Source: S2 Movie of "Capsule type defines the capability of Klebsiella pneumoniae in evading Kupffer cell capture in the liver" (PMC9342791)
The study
The authors inject K. pneumoniae strains with different capsules, or none, into mouse veins, follow the bacteria in blood and organs, and image the living liver by intravital confocal microscopy.

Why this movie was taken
It compares two Clec4f-DTR mice, in which Kupffer cells (KCs, liver-resident macrophages) carry the diphtheria toxin receptor. Left: no diphtheria toxin (-DT). Right: toxin given before infection to deplete KCs (+DT). Both received the acapsular mutant (Δcps) of strain ATCC43816 intravenously; methods give 5 × 10^7 CFU. Green: FITC-labelled bacteria. Red: KCs (anti-F4/80). Cyan: liver sinusoidal endothelial cells, LSEC (anti-CD31), outlining the sinusoids. Methods give about 2 s between images. Each panel has its own clock, from 0 to about 1 min 51 s (left) and 1 min 55 s (right); exact time after infection is not stated for this movie. Scale bar 10 µm.

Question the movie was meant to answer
How do acapsular bacteria behave in the liver sinusoids, and does this differ between mice with and without toxin treatment?

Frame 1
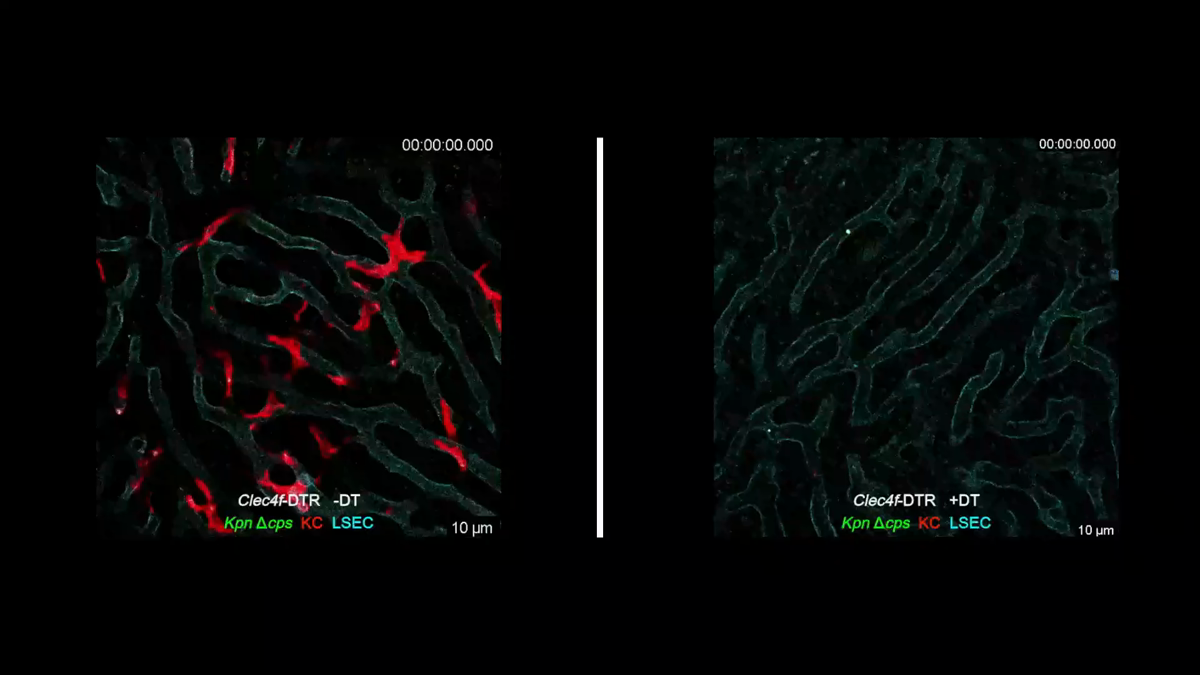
The liver is filtering blood through its sinusoids, narrow, slow-flow capillaries lined by CD31-labelled endothelium that run between unlabelled plates of hepatocytes, the dark spaces here. Kupffer cells sit inside these vessels, anchored to the wall with their processes in the stream. From other work, they bind passing bacteria through scavenger, complement and other receptors and then engulf them. A capsule can hide the surface structures these receptors recognise, so the acapsular mutant should expose them. Killing the Clec4f-expressing Kupffer cells with toxin tests whether they, rather than the endothelium or slow flow alone, hold the bacteria.

In the mouse without toxin, many F4/80-positive cells lie along the sinusoids, some branched and placed at vessel junctions, where much of the blood must pass close to them. A few small bright points on these cells could be bacteria already caught, but the signal overlap makes this uncertain. In the toxin-treated mouse, F4/80-positive cells are essentially absent while the CD31 network remains continuous, so depletion appears effective without gross loss of the vessels. Two distinct bright spots there, probably FITC-labelled bacteria, lie at or within sinusoids. One frame cannot show whether they are flowing or attached.

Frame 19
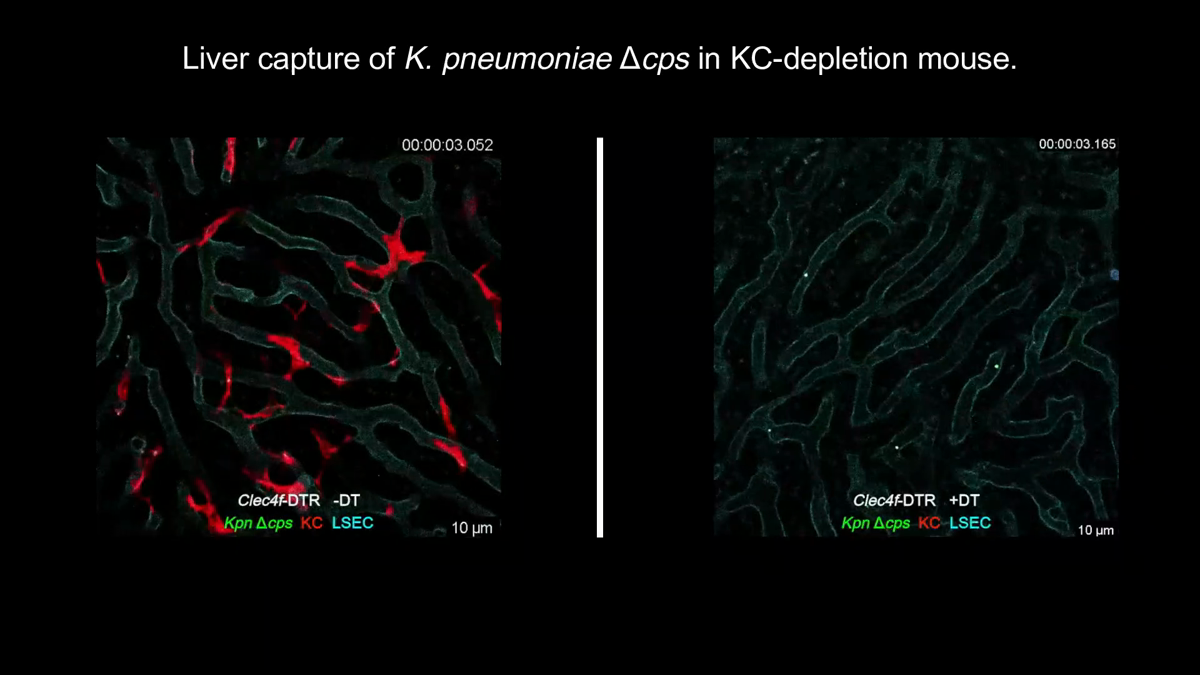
Without Kupffer cells, blood is carrying acapsular bacteria through the sinusoids instead of leaving them held. In the toxin-treated mouse, the brighter of the two spots seen at the start advances along its own sinusoid in two successive steps of about two vessel widths per 0.8 s image, which fits one bacterium moving with the blood. Others appear in different sinusoids for a single image, and by 3.2 s three are at new sites. A much larger rounded body, seen once at 0.8 s, is more likely a circulating host cell. The second original spot has not moved, so it is probably attached or lodged. The endothelium, a surviving macrophage out of view or a narrow point could each hold it.

In the mouse without toxin, the Kupffer cells keep their shape and position, as expected over seconds. The small bright points on them also stay put, but they show no excess of the FITC signal over the endothelial one, so they may be autofluorescent granules inside the macrophages rather than bacteria caught earlier. No capture is seen and no obvious free bacteria are in the stream. The injected cells may not have reached this field yet, or may already have been cleared.

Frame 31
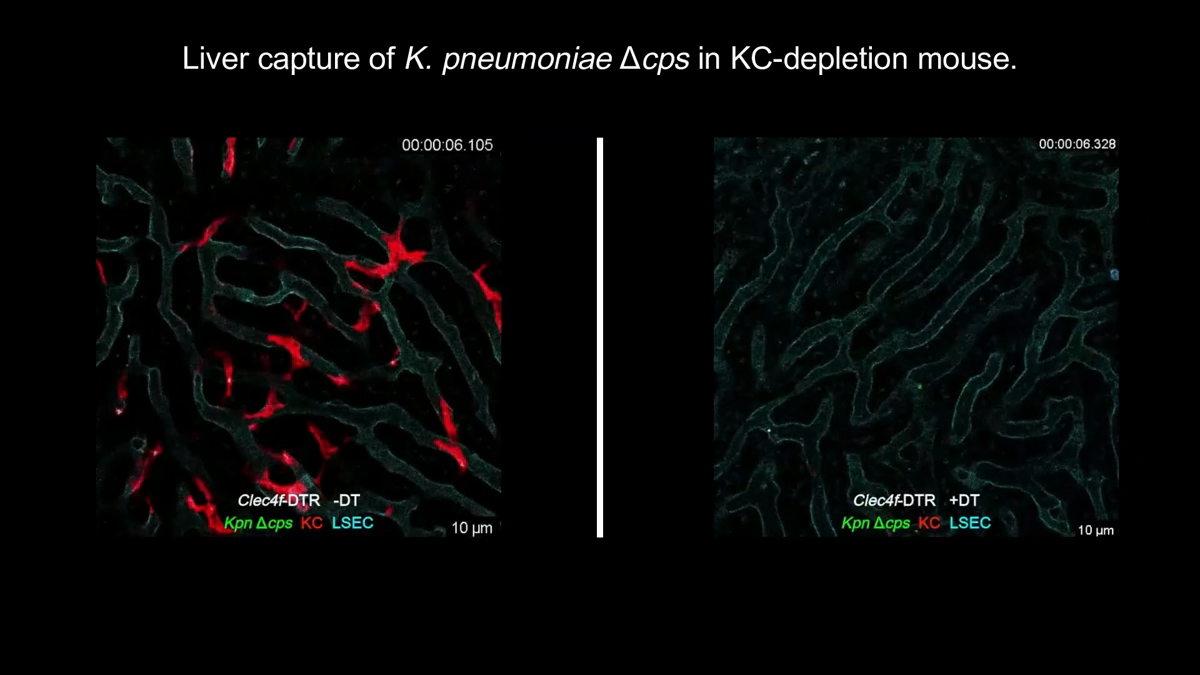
Blood flow is carrying acapsular bacteria through the toxin-treated liver without lasting arrest. A bacterium partway along one long sinusoid appears farther along the same vessel in each of the next two images, reaches a branch point, and is then gone. This is probably one cell carried in steps of three to four vessel widths, although separate bacteria passing in turn remain possible. The other newly arrived bacteria also leave their sites, and only a faint one shows in another sinusoid at the end. The spot that stayed put at the start is still held after 6 s, so retention without Kupffer cells is possible but rare here.

In the untreated mouse, the bright points on the Kupffer cells persist unchanged, which does not separate bound bacteria from granules of the macrophages themselves. Some cell outlines and nearby sinusoids change together, which indicates a focal shift rather than macrophage movement. No new capture is evident.

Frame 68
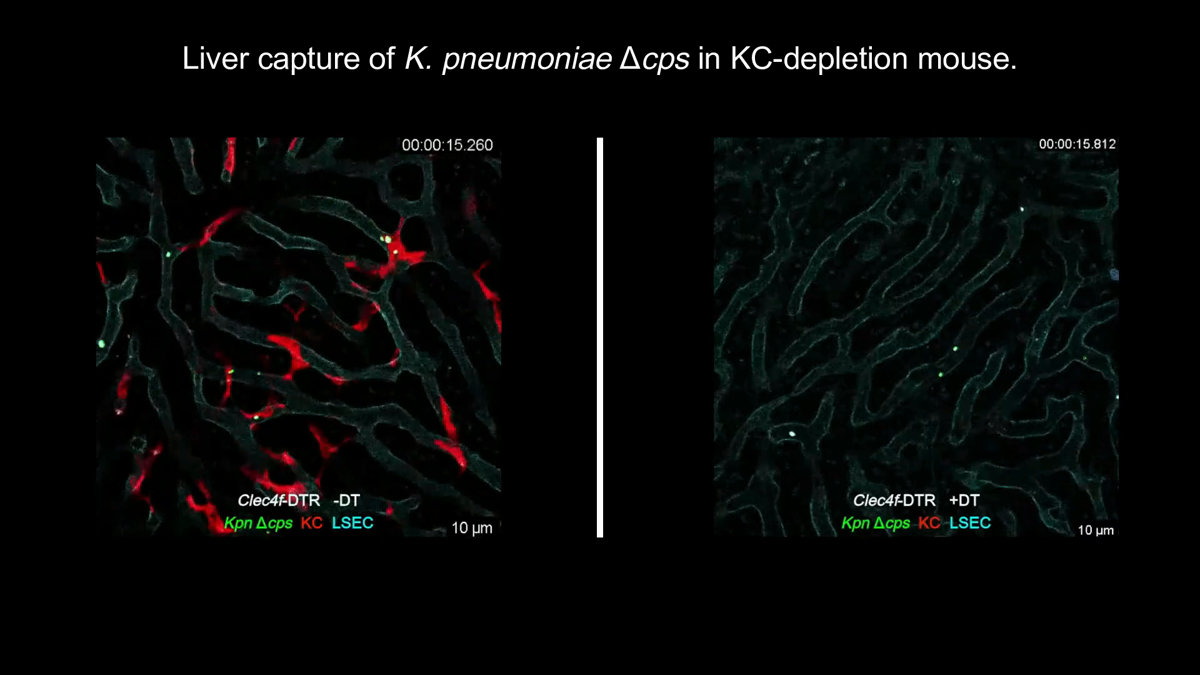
Kupffer cells in the untreated mouse are now catching acapsular bacteria from the flowing blood. Free bacteria begin crossing these sinusoids at about 6.9 s after none were evident, so the injected cells are probably only now reaching this field. One bacterium stays on the smaller Kupffer cell at a sinusoid branch from 10.7 s and another on the large branched Kupffer cell at a vessel junction from 11.4 s, and both are still there at 15.3 s. More gather at the large cell's upstream or adjoining edge, and one holds at the tip of an elongated cell from 13.0 s, while most bacteria away from macrophages disappear between images. Such abrupt, lasting arrest points to receptor binding at the surface; engulfment cannot be judged yet.

In the toxin-treated mouse, bacteria also arrive in greater numbers and most move on. One, however, has held its place since about 9.5 s, and the spot lodged since the start dims near the end but has kept its site, so some retention occurs without visible Kupffer cells, perhaps on endothelium or at a narrowing.

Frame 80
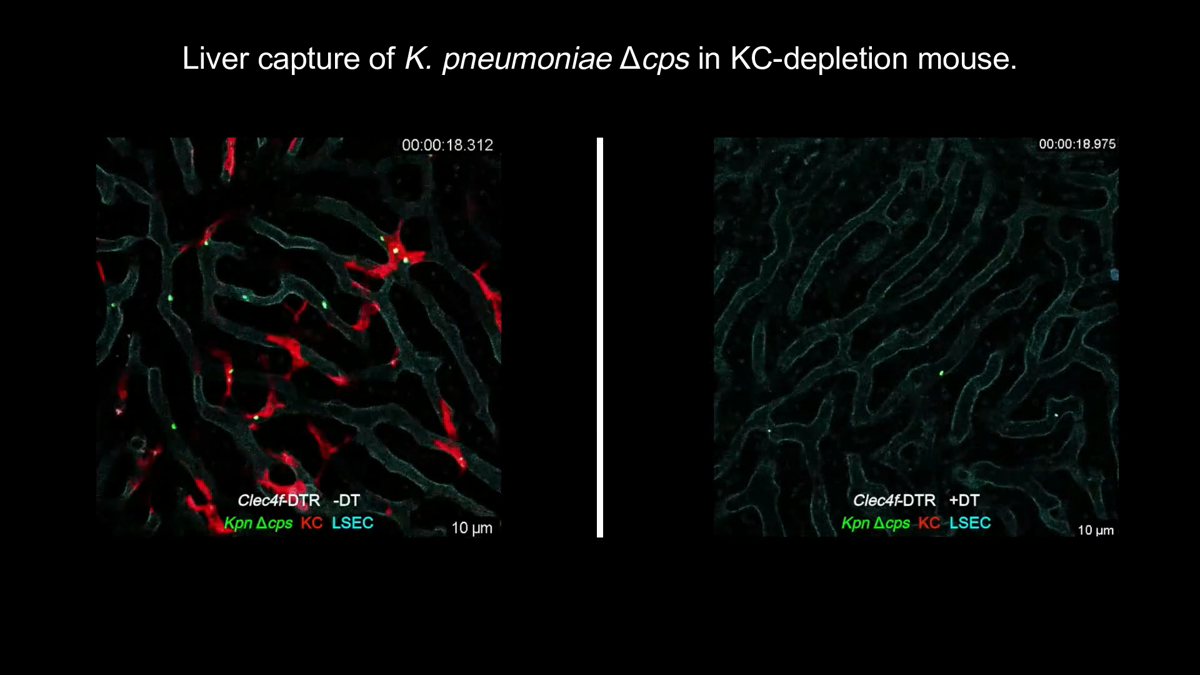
Kupffer cells in the untreated mouse keep adding to their catch. A bacterium stops on the elongated macrophage near the vessel junction at 16.0 s and is still there at 18.3 s, while those on two smaller Kupffer cells stay put. On the large branched cell, bacteria shift from its edge onto the body and one appears farther across by 17.6 s, which could be sliding over the surface or a fresh capture; uptake cannot be resolved.

One bacterium creeps along a macrophage-free stretch of sinusoid, only two to three vessel widths in 3 s, while another in a nearby segment covers a longer distance between single images. The slow one is probably in weak contact with the endothelium or in sluggish local flow.

In the toxin-treated mouse, most bacteria seen at 15.8 s are gone. The long-held one remains, now for about 9.5 s, and the spot that has sat at its site since the start of the recording shows clearly again, so two are retained without visible Kupffer cells. Another held for over 2 s disappears by 19.0 s, suggesting that such retention can also be brief.

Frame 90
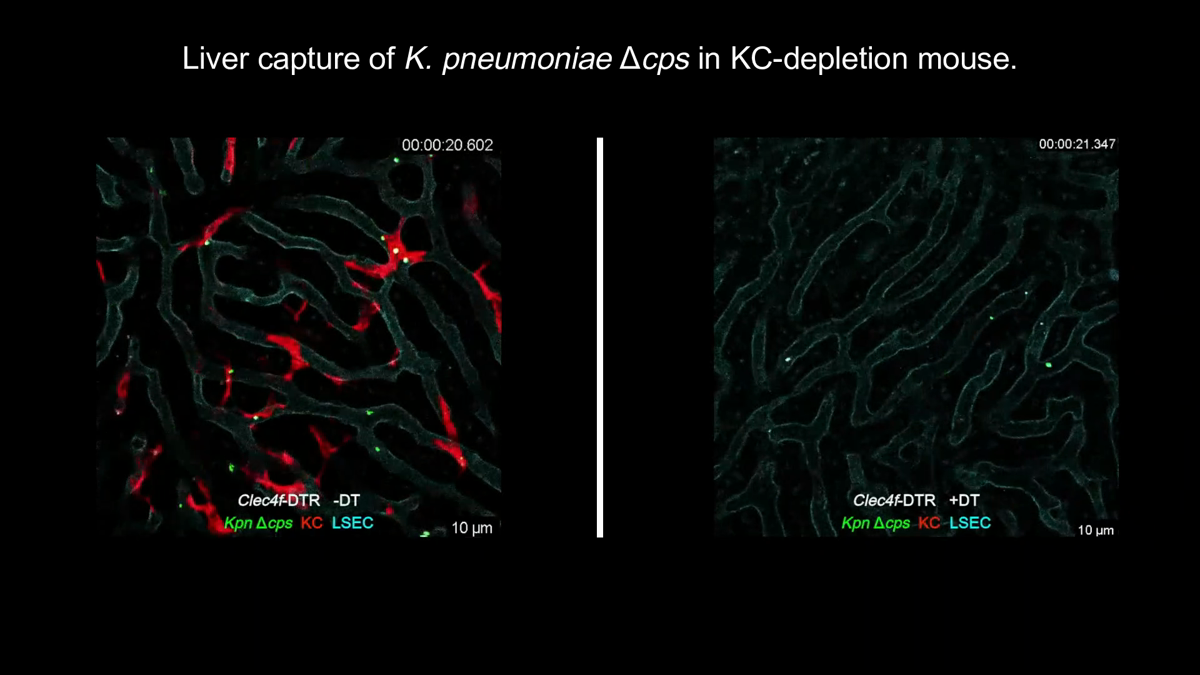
Kupffer cells in the untreated mouse are holding their catch while blood keeps delivering more bacteria, and contact does not always lead to capture. The three bacteria on the large branched macrophage, the one on the elongated cell and those on two smaller cells all stay put. A bright bacterium lies against one of those smaller cells at 19.8 s, but most of its signal is gone by 20.6 s, so it probably brushed past before enough receptors engaged. Two bacteria then lie farther along a macrophage-free sinusoid, probably carried there by flow. Elsewhere, the creeping bacterium advances less than another vessel width from 18.3 to 19.1 s and is gone by 19.8 s, which fits weak contact or slow flow.

In the toxin-treated mouse, the bacterium held for about 10 s keeps still until 19.8 s, then two appear to advance in tandem along the same sinusoid, suggesting a pause followed by release. A second has also left its site. The faint one that remains of the three seen at 19.0 s has not left its site since the start, over 21 s, so retention without Kupffer cells is often reversible but can also last.

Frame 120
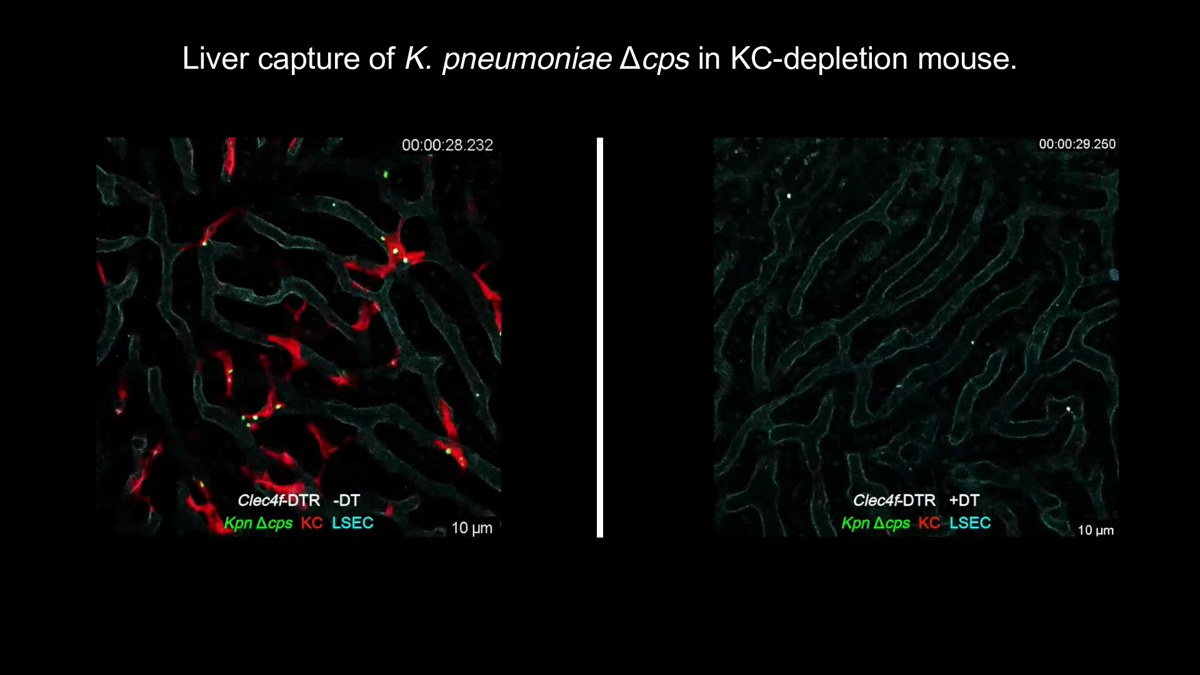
Kupffer cells in the untreated mouse are accumulating bacteria, several per cell, while keeping nearly everything already bound. The small macrophage at a sinusoid branch goes from one bacterium to three by 22.1 s. One of these then shifts across to the cell's far end by 22.9 to 23.7 s and stays, as if sliding over the surface before firm binding. At 28.2 s a fourth touches a small F4/80-positive patch just below it. On the elongated cell downstream, a new bacterium appears at 21.4 s, shifts slightly by 22.9 s, then stays put. This fits a loose first contact followed by firm receptor binding, though early uptake is possible. The three on the large branched cell do not move. Contact still sometimes fails: a bacterium lying on a central Kupffer cell at 26.7 s is gone by 28.2 s.

In the toxin-treated mouse, most arriving bacteria change position between images, but two small ones are held. One has sat at its site since the start. The other appears at a sinusoid branch at 22.1 s and inches along the vessel by only about a third of a vessel width in 7 s, a pace far below blood transport that suggests weak, repeated wall contact. Both dim by 29.3 s, probably with focus.

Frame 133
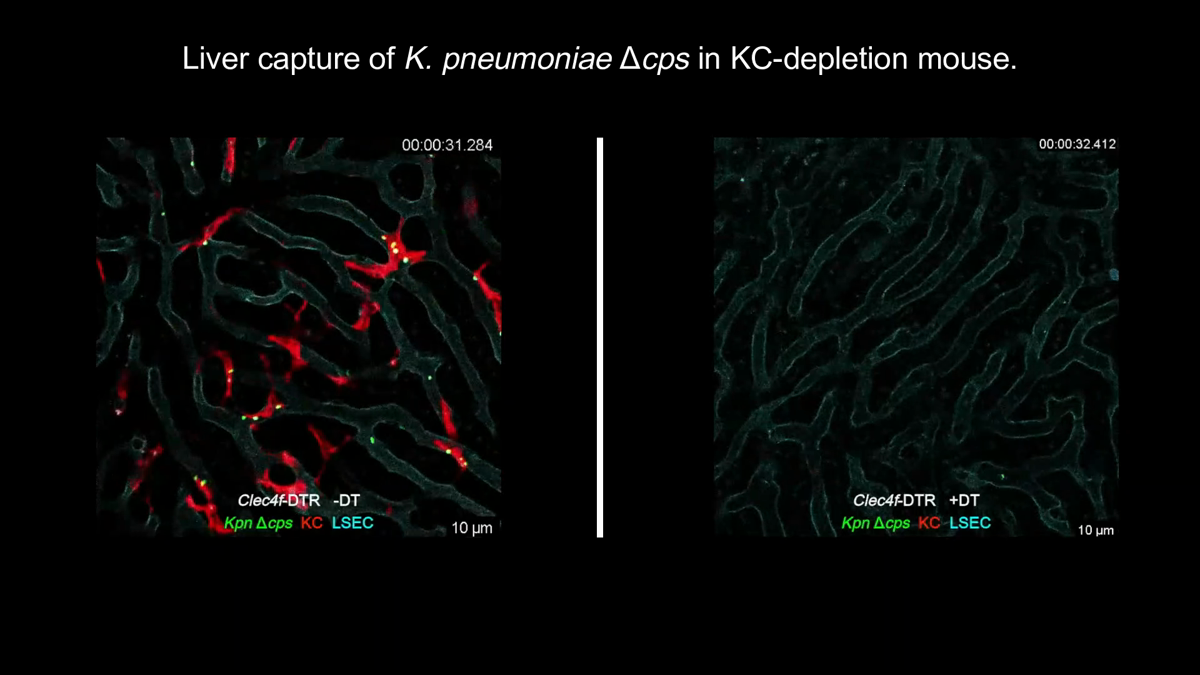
Kupffer cells in the untreated mouse meet another pulse of bacteria and capture only part of it. Two reach the vessel beside the large branched macrophage at 29.0 s. By 30.5 s that cell carries four instead of three, and all four remain at 31.3 s. A macrophage at the far right gains one at 30.5 s and still holds it. The small macrophage at the branch keeps its three, while the fourth bacterium near it is gone by 29.8 s, so at least one contact was probably weak, although a shift out of focus is possible.

Where no macrophage lies in the way, bacteria pass through. Several strung along one sinusoid at 29.8 s are gone at the next image, and in the vessel leading off the small macrophage, two appear to advance about three vessel widths per image, a pace that fits carriage by blood.

In the toxin-treated mouse, the brighter bacteria seen at 29.3 s have left their sites by 30.0 s, while the two small retained ones persist. The creeping one moves on by only about half a vessel width at 32.4 s. The one lodged since the start fades almost to background near 31 s and returns at the same site, as expected from a small change of focus rather than release.

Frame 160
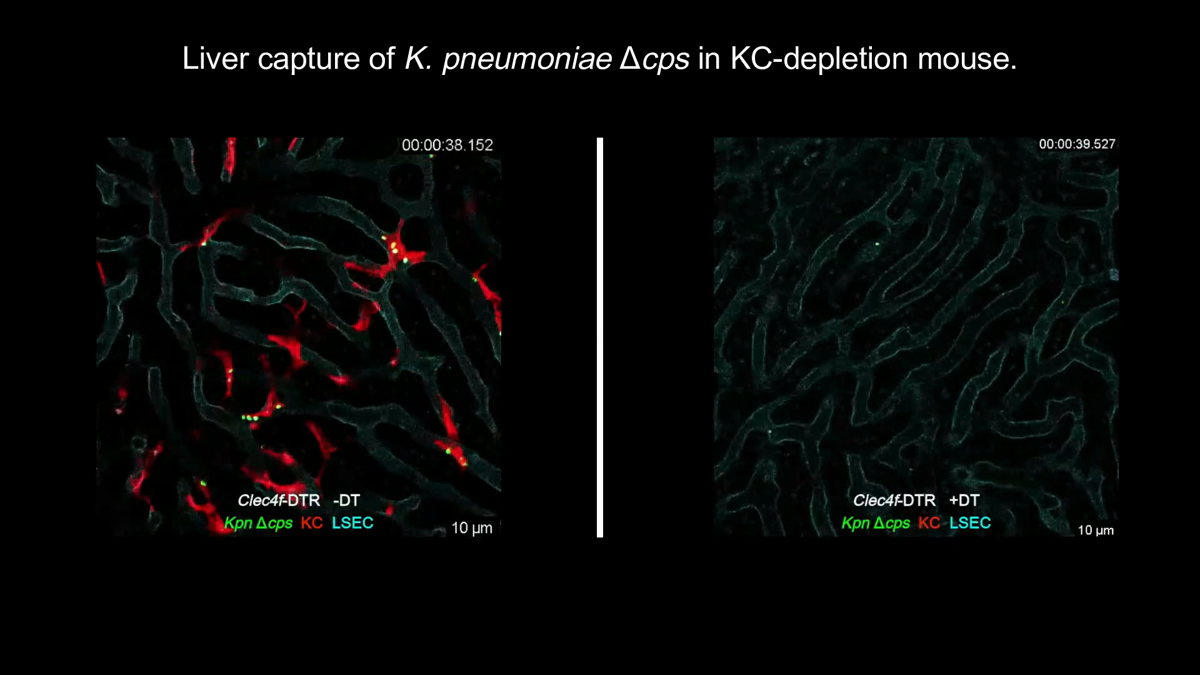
A Kupffer cell in the untreated mouse makes a capture whose steps can be followed. The small macrophage at the sinusoid branch starts with three bacteria. At 33.6 s a fourth lies just short of the pair at its edge, and by 34.3 s it has closed the gap. The resulting row of three, with the fourth farther along the cell, then stays put to 38.2 s. This fits delivery by flow, brief slowing and firm surface binding; lying at the cell's margin, the row probably has not been engulfed yet.

The large branched cell keeps its four. Uncaptured bacteria, including one advancing along a macrophage-free sinusoid and a pair at a junction at 33.6 s, soon vanish, and fewer free ones appear by the end, perhaps a lull in delivery.

In the toxin-treated mouse, most bacteria still come and go. The same two small ones stay: the slow creeper hardly moves along its sinusoid between 32.4 and 39.5 s, and the one lodged since the start brightens and dims at a fixed site as focus changes. Occasional retention therefore persists, but the number held does not grow.

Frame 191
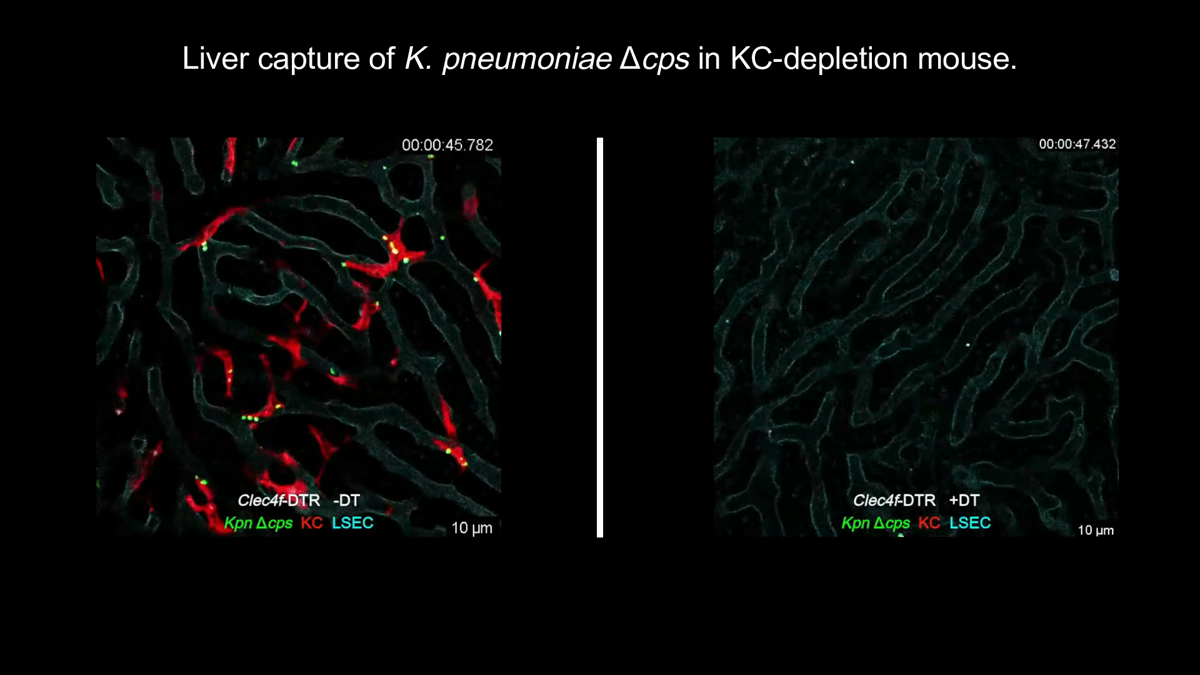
Kupffer cells in the untreated mouse resume catching bacteria as delivery picks up again after the brief lull. A bacterium appears at the edge of the Kupffer cell just below the large branched one at 44.3 s and is still there at 45.8 s. By then another touches the tip of the branched cell's long process, and the elongated macrophage near the vessel junction has had two at its end instead of one since 45.0 s. These last two are recent enough to be passing contacts; a slight focal shift, which also brings more F4/80 signal into view, may contribute. The older catch stays put: four on the branched cell, and the row of three plus one on the small macrophage. Its lasting place at the cell margin fits strong binding, with no visible sign of engulfment.

In the toxin-treated mouse, a small burst arrives at 41.9 to 42.7 s and is almost gone by 44.3 s. One bacterium holds its site for about 3 s, then is no longer evident. The slow creeper is still at its branch, less than one vessel width from where it appeared at 22 s, and the one lodged since the start is visible again at 47.4 s, so a few bacteria are retained without the catch growing.

